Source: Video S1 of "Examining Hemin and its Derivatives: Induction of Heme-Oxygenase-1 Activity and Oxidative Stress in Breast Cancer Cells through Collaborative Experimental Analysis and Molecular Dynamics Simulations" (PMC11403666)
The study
The authors treat MDA-MB-231 cells, a human triple-negative breast cancer line, with hemin, a hemin-tyrosine conjugate or a hemin-styrene conjugate, and test migration, heme oxygenase-1, apoptosis markers, mitochondrial function and reactive oxygen species.

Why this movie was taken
It is the untreated control of the scratch (wound healing) assay; companion movies show cells given 4 or 8 µM of each compound. Cells were seeded in a 24-well plate around a silicone insert, which was removed after 24 h to leave a cell-free gap; treated wells then received compounds in serum-free RPMI. Single panel, greyscale, imaged in an IncuCyte system; no fluorescent marker is described for this assay, and the exact contrast mode or image processing is not stated. One image per hour; the printed clock runs from 0 h to 23 h. Scale bar 800 µm; field 2.75 x 2.44 mm. Treatment is known from the caption, not from a label in the frames.

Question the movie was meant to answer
How does the area of the gap change over about a day, if at all, in untreated cells?

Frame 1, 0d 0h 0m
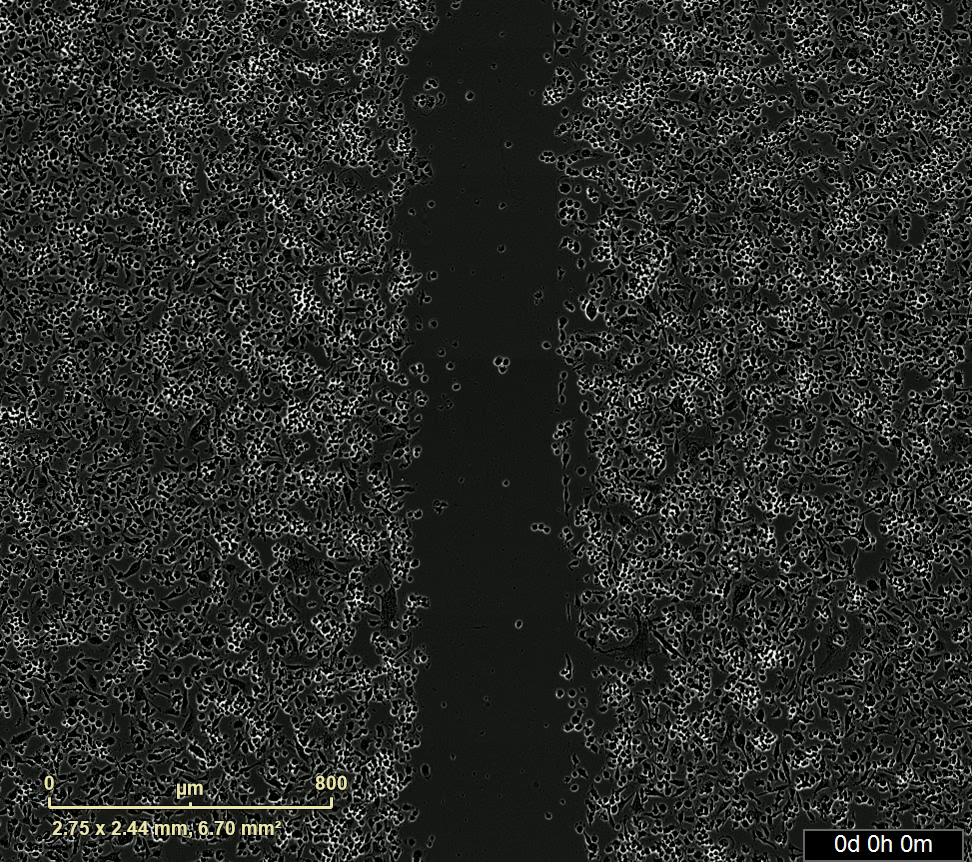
Two sheets of MDA-MB-231 cells face each other across a strip of bare plastic that the silicone insert kept free of cells. Because the insert was lifted rather than a blade dragged, the front cells have lost a physical barrier without being torn, so wound signals from broken cells should be minor. These triple-negative cells are mesenchymal-like; from other work Zeb1 holds their E-cadherin down (PMC13607604), and they crawl largely as individuals, pushing out actin-driven protrusions, gripping matrix through integrins and pulling up the rear by myosin contraction. Free space and contact with crowded neighbours behind normally bias that crawling into the gap. Closure here sets the baseline for judging hemin and its conjugates; serum-free medium, if the control shares it, would limit division but not abolish it.

At time zero the gap is open, about 350 to 450 µm wide, with only scattered round cells or small clusters in it, probably loosely attached or stranded when the insert came off. The sheets are dense but not sealed: many cells are rounded and bunched, spindle-shaped cells lie among them, and small bare patches remain. Rounding probably reflects incomplete spreading or crowding, though stress or death cannot be excluded from shape alone. The two fronts differ. One is ragged, with rounded cells and deep bays. Along stretches of the other, thin cells already lie end to end on a nearly straight line, perhaps where they had settled against the insert wall.

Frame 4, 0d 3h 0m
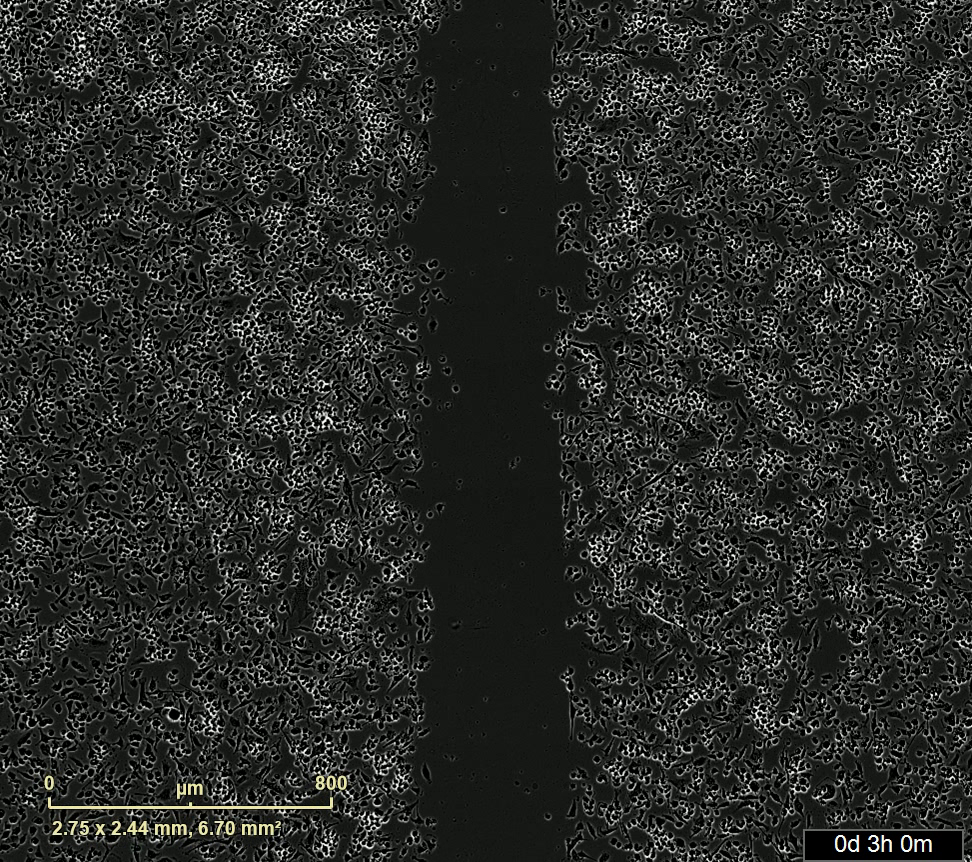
One front has already begun to move and the other has not. Over three hours the ragged margin advances about 22 µm, roughly one cell diameter or 7 µm an hour, while the opposite front stays within measurement error of its first position, so the gap still measures roughly 350 to 400 µm across most of its length. The gaining cells start without a visible lag, by closing up bays and by lengthening from rounded into more pointed shapes. The static front is now close to a straight line, with thin cells strung along it as they were at the start. Whatever holds those cells acted from the beginning, so a slow build-up of adhesions or polarity explains them poorly.

Behind the fronts, clumps of rounded cells shift and regroup from hour to hour, bare patches open and fill, and long spindle cells thread between them. This fits individual crawling with weak cohesion, although loosely held clumps may also drift passively. Most stranded round cells have left the middle of the gap, including a small cluster that stayed put for two hours and then vanished, supporting the idea that they were poorly attached. Several close to the gaining front remain.

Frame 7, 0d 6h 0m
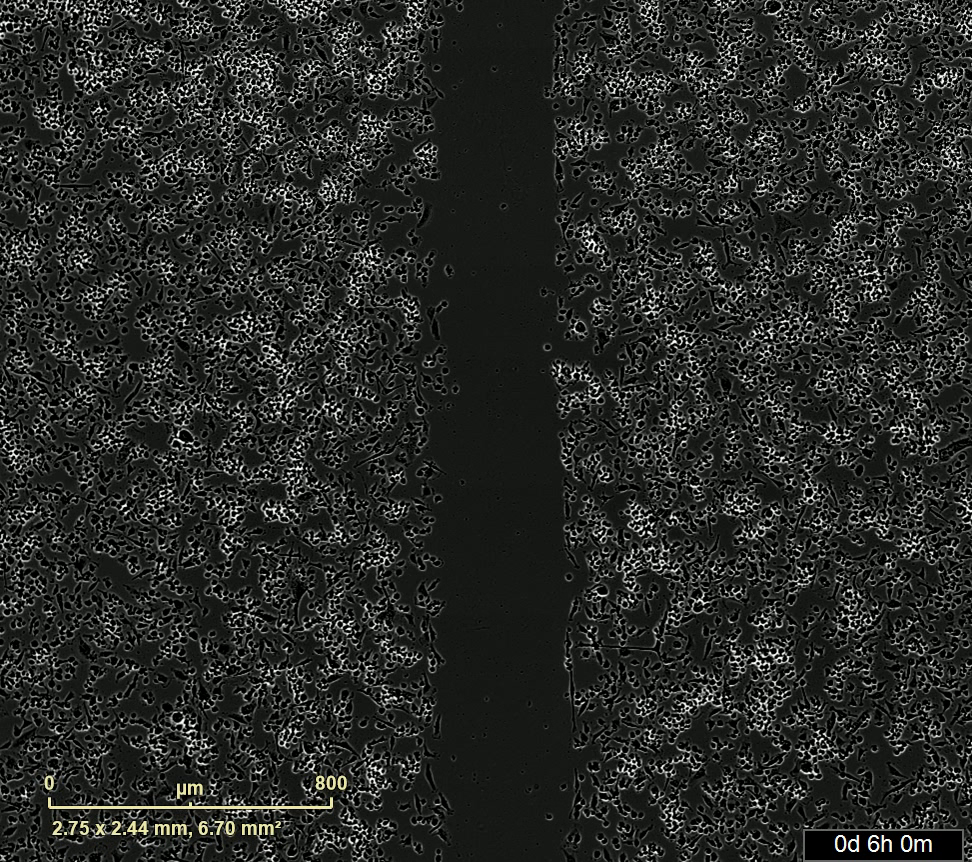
The gaining front keeps its pace, advancing another 23 µm in three hours, about one cell diameter, and it does so mostly by filling in its own ragged edge. Bays present at 3 h have largely filled, and many cells there have gone from rounded to elongated or multi-pronged, so they are gripping and spreading as they move. The opposite front is stationary apart from partly filled notches, and the gap is now about 320 to 370 µm wide. Its thin cells still lie along the margin, one of them drawn out over more than 100 µm, and a few at the gaining edge have begun to do the same. A boundary left on the plastic by the insert would explain a line that holds from the start; cells that simply have not polarised yet would explain the gaining side equally well.

Within the sheets, rounded cells gather into tighter clumps and bare patches cover more than twice the area they did at the start, with spindle cells crossing them. Clumps shift about a cell diameter an hour with little shared direction, which argues against a general current but does not show whether they crawl, pull together or are nudged. Cells that hold each other more than the plastic would push little toward the gap. Weak spreading, perhaps from low serum, is one possible cause.

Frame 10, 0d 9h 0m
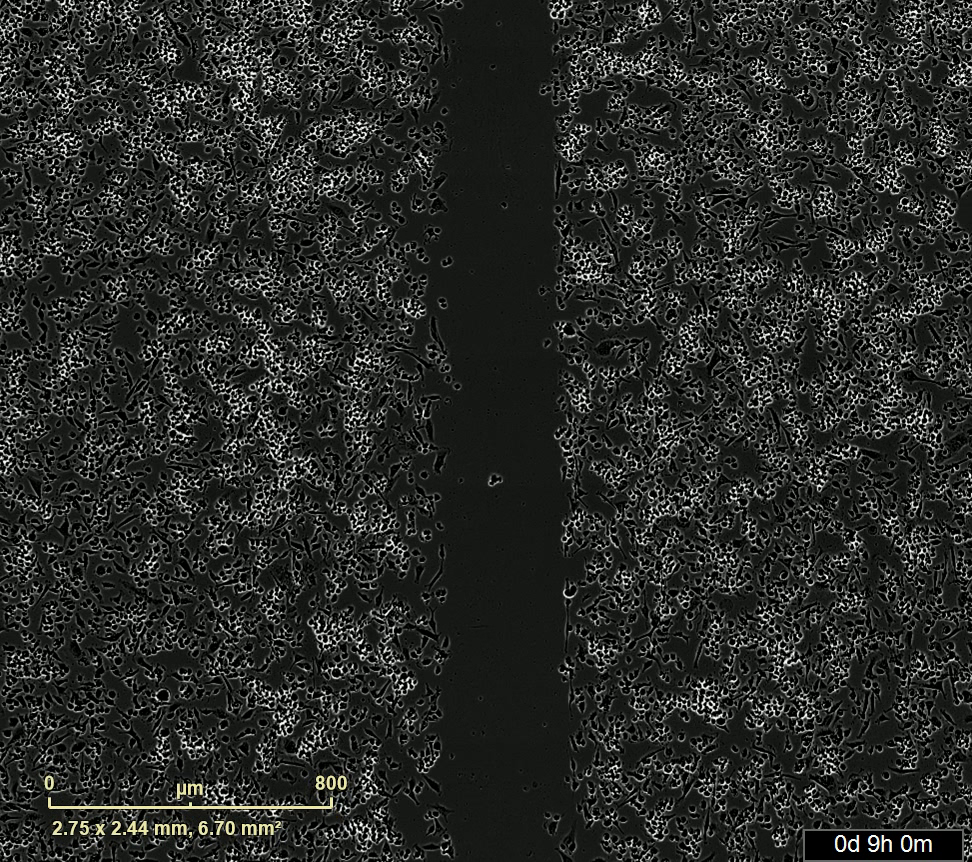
The gaining front is still advancing, by about 20 µm in three hours, so it has not slowed since the start, while the opposite front again stays where it was. The gap is now about 310 to 360 µm wide. A spread cell on the gaining side shows how the advance is turned aside: at 7 h it reaches out obliquely ahead of its neighbours, and at 8 and 9 h a similar broad cell, probably the same one, lies almost parallel to the margin instead of going on across. Other slender cells there also run along the edge. These cells can protrude and grip the plastic, so something about direction, such as a boundary on the surface, may be limiting them more than the ability to move. Several round single cells just ahead of both margins keep almost exactly the same positions, so they are probably anchored but not crawling.

A small group of about three cells is in the gap at 7 h. If the similar group at 8 h is the same one, it moved about 240 µm in an hour, much faster than these cells usually crawl; it then stays put to 9 h. Drift and settling is likelier. Behind the static front a large round cell, if correctly followed, shifts about 95 µm from within the sheet to the margin, near 30 µm an hour, a pace that crawling could reach but that does not prove it.

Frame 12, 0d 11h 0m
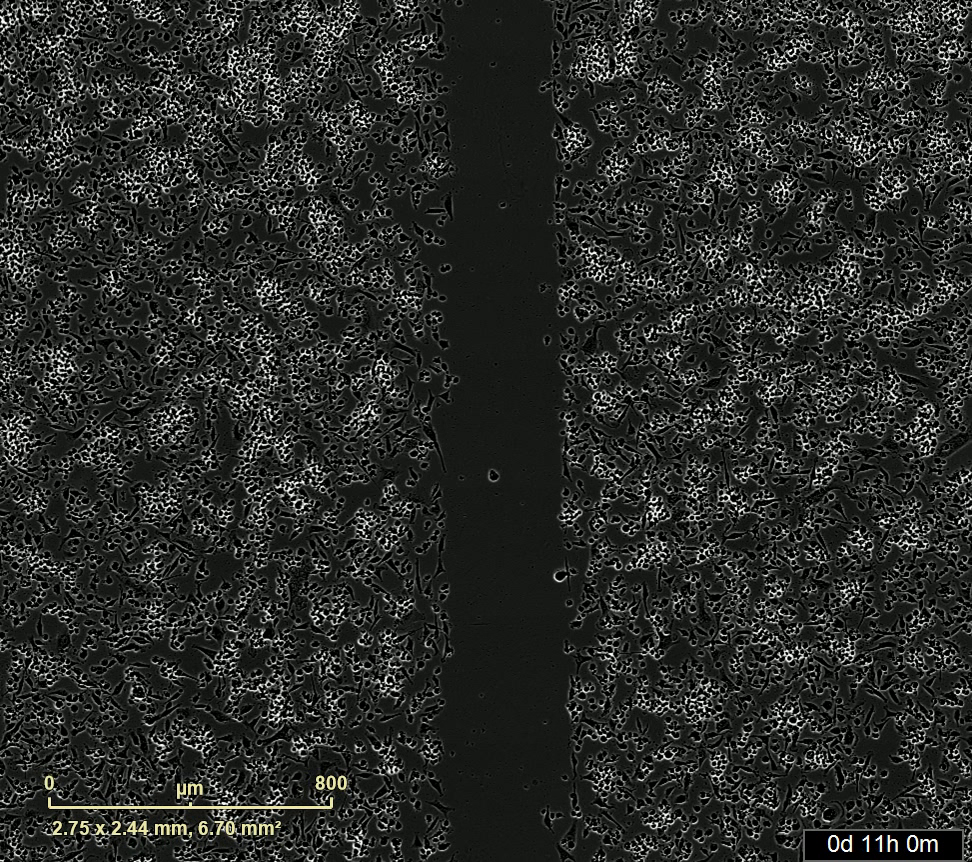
The gaining front is close to the end of its advance: it moves about 10 µm in two hours, small but consistent along its length, while the opposite front does not move. The gap is still about 290 to 340 µm wide. Along the gaining margin, which is becoming straighter as its bays close, a few slender cells reach slightly into the space. One long spindle slants forward but still lies mostly along the edge, so its polarity is at best partly toward the gap. Several round cells ahead of both fronts barely move.

The three-lobed group in mid-gap becomes one compact round body by 10 h and stays there at 11 h. Its cells may have pulled together, or some may have left; either way, it does not spread or crawl. At the opposite margin, the large round cell shifts about 50 µm by 10 h, then stops, which could be a brief slip of a weakly held cell or active movement. Its rounding could mean mitosis, but no division is seen.

Inside the sheets, clumps regroup between images while spindle cells persist among them, and this restlessness has little common direction, so it does not add up to an advance.

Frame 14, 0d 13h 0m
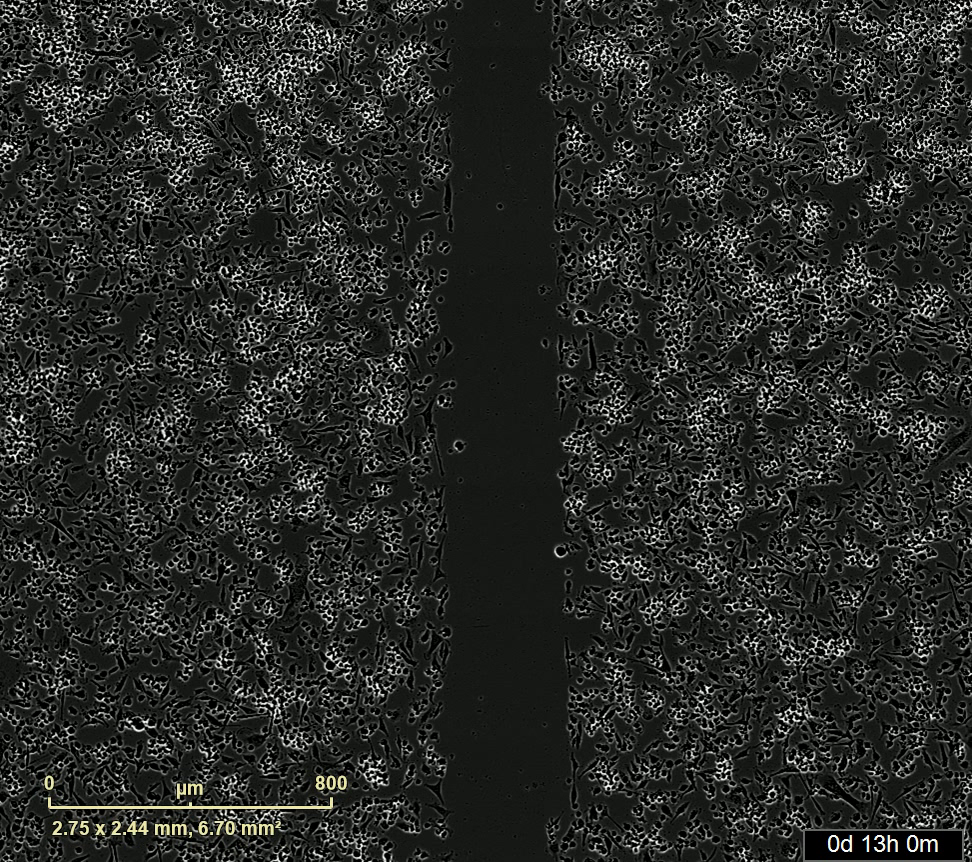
The front that had been gaining has now stopped: it moves about 2 µm in two hours, no more than the measurement error, and the gap remains about 290 to 340 µm wide. It stops as it straightens, with its cells now lying much closer to a single line than at the start. More of the spindle cells at both fronts lie stretched along the margin, including a long one on the side that gained early and several opposite it. They have elongated and gripped the plastic, but their axis runs parallel to the gap, so crawling along that axis would not close it. A residue or matrix edge left by the insert could guide them, though neighbour contacts could do the same. Cells on lines of fibronectin align with them and avoid adhering across non-adhesive gaps (PMC7357833), so an uncoated strip is a reasonable guess.

The round body in mid-gap moves about 130 µm by 12 h, then stops beside one front. In the same hour the large round cell at the opposite front shifts about 50 µm in a broadly similar direction along the gap, then nearly stops. This shared timing makes passive displacement by the medium likelier than active crawling for both, including the large cell's earlier slip. Neither visibly spreads.

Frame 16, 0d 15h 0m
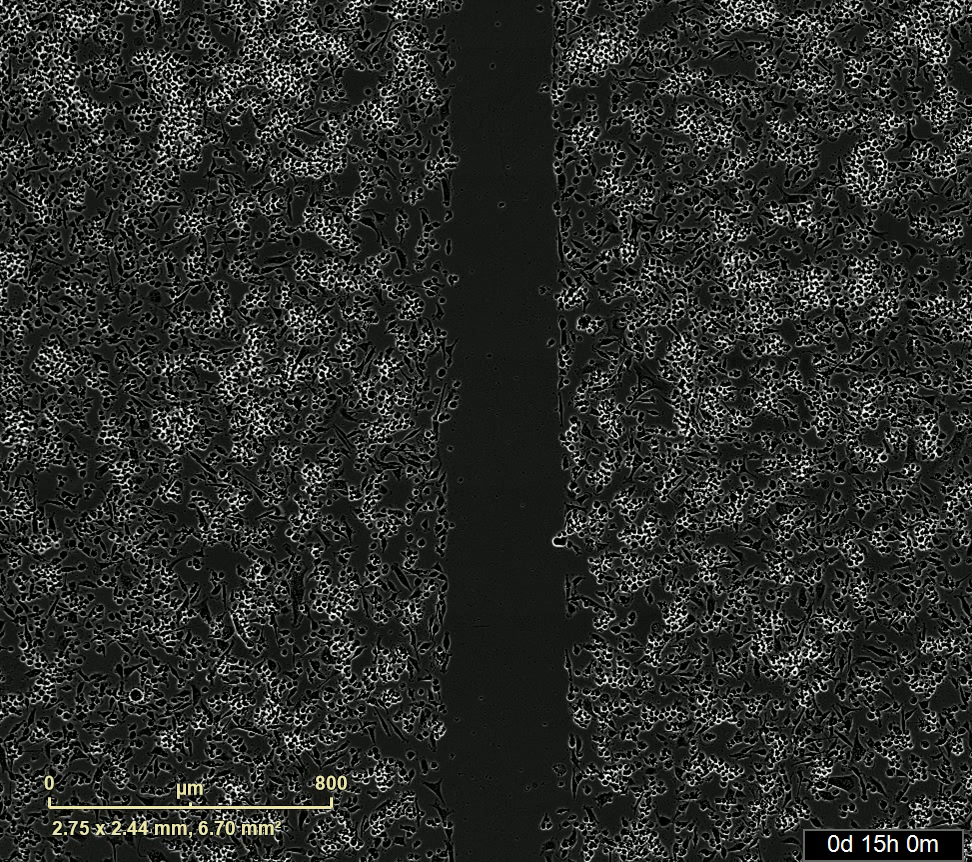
The attached front cells still do not advance: the gap stays about 290 to 340 µm wide, and long, thin cells at both margins remain aligned along it. Their persistence favours stable adhesion over imminent invasion.

The round body beside the early-gaining front barely moves by 14 h but is gone at 15 h, with no spread cell in its place. It probably detached or drifted away. The large round cell opposite stays put to 14 h, then shifts about 25 µm and looks flattened on one side as a rounded clump settles against it. Contact or partial overlap could explain this; no division is seen.

Inside the sheets, clumps again relocate within an hour, and where one thins near the front, dark, well-spread, multi-pronged cells become clear. Cells seldom spread so fully that quickly, so they were probably uncovered rather than newly formed, which supports a loose layer over firmly attached cells. If so, clump movement says little about migration.

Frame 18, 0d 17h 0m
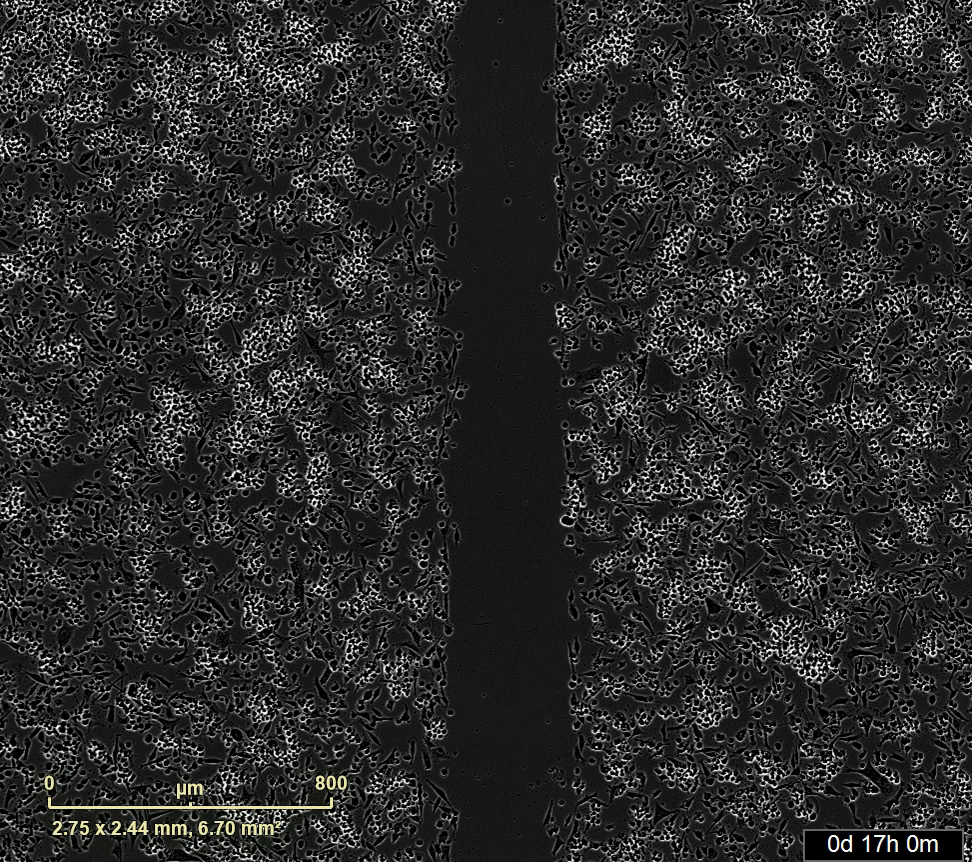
The firmly attached front cells still do not clearly enter the gap, which remains about 280 to 330 µm wide, no real change from 15 h. Thin, elongated cells persist along both margins, and small round cells just ahead of them stay put. Adhesion therefore seems to hold without polarity into the free space, though low serum or a guiding edge left by the insert remain only possible reasons.

Beside the front opposite the early-gaining one, the large round cell shifts about 60 µm along the margin by 16 h and then almost stops. It stays pressed against a rounded clump and remains broader than it is tall at both 16 and 17 h, so it has not regained its earlier round outline. Contact with the clump, which lies next to it at each hour, is enough to explain the shape, and the two may be carried together, although the clump cannot be followed cell by cell. It does not divide.

Within the sheets, rounded clumps again regroup hourly. A star-shaped cell exposed at 15 h is broad and clear at 16 h, but by 17 h only a narrow dark wedge lies near its place. Clumps probably cover part of it, or it may have drawn in its arms within the hour; if so, some attached cells change shape quickly, and a newly visible spread cell need not always have been hidden.

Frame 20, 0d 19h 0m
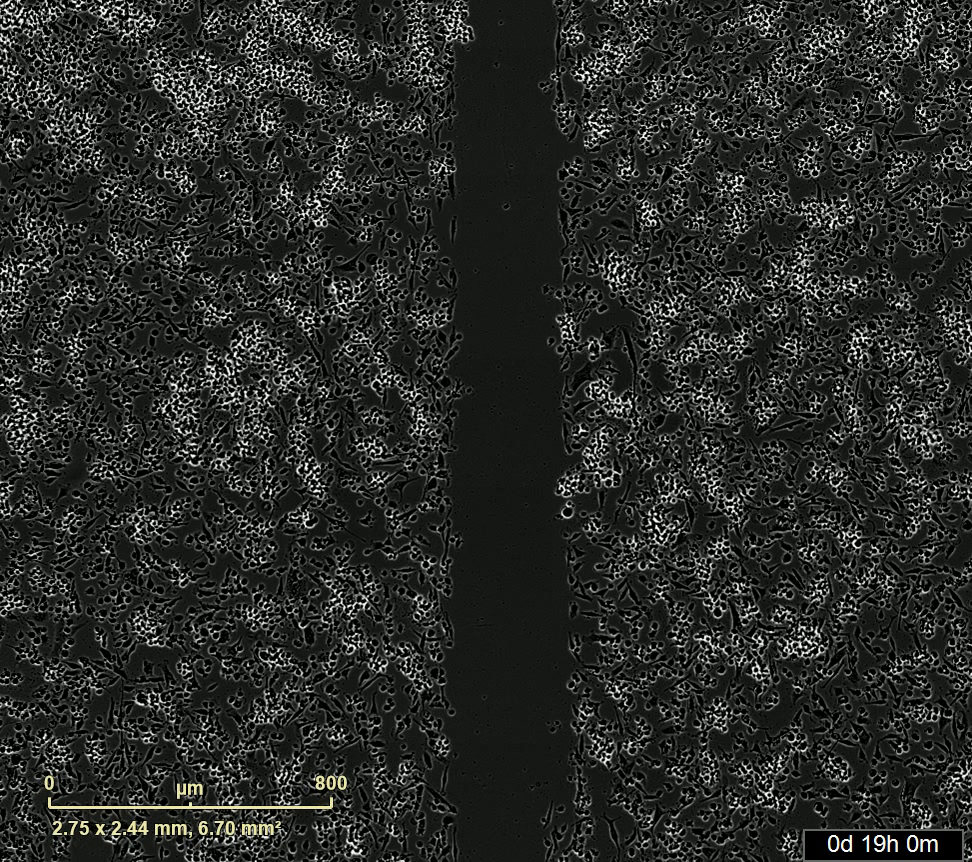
The attached front cells still do not advance: slender cells lie along both margins and most of the gap remains about 280 to 330 µm wide. At one end it narrows to roughly 240 µm, because a clump of rounded cells on the early-gaining side projects about 35 µm past its front at 18 h and about 55 µm at 19 h. A clump also projected at this end at 16 h and had drawn back by 17 h, so the bulging is reversible. No spread cells lead it, so loose cells have probably been pushed or have slid over the edge, and this local drop in gap area should not be counted as migration.

At the opposite front, the large round cell shifts about 35 µm along the margin by 18 h, then nearly stops, repeating its slip-and-stick pattern.

Just behind that front, thinning clumps expose broad, well-spread cells and a very thin one, perhaps two end to end, about 200 µm long. Their outlines differ from hour to hour, so they may be reshaping actively, though shifting cover could alter what is visible. Either way, strong spreading here does not produce entry into the gap.

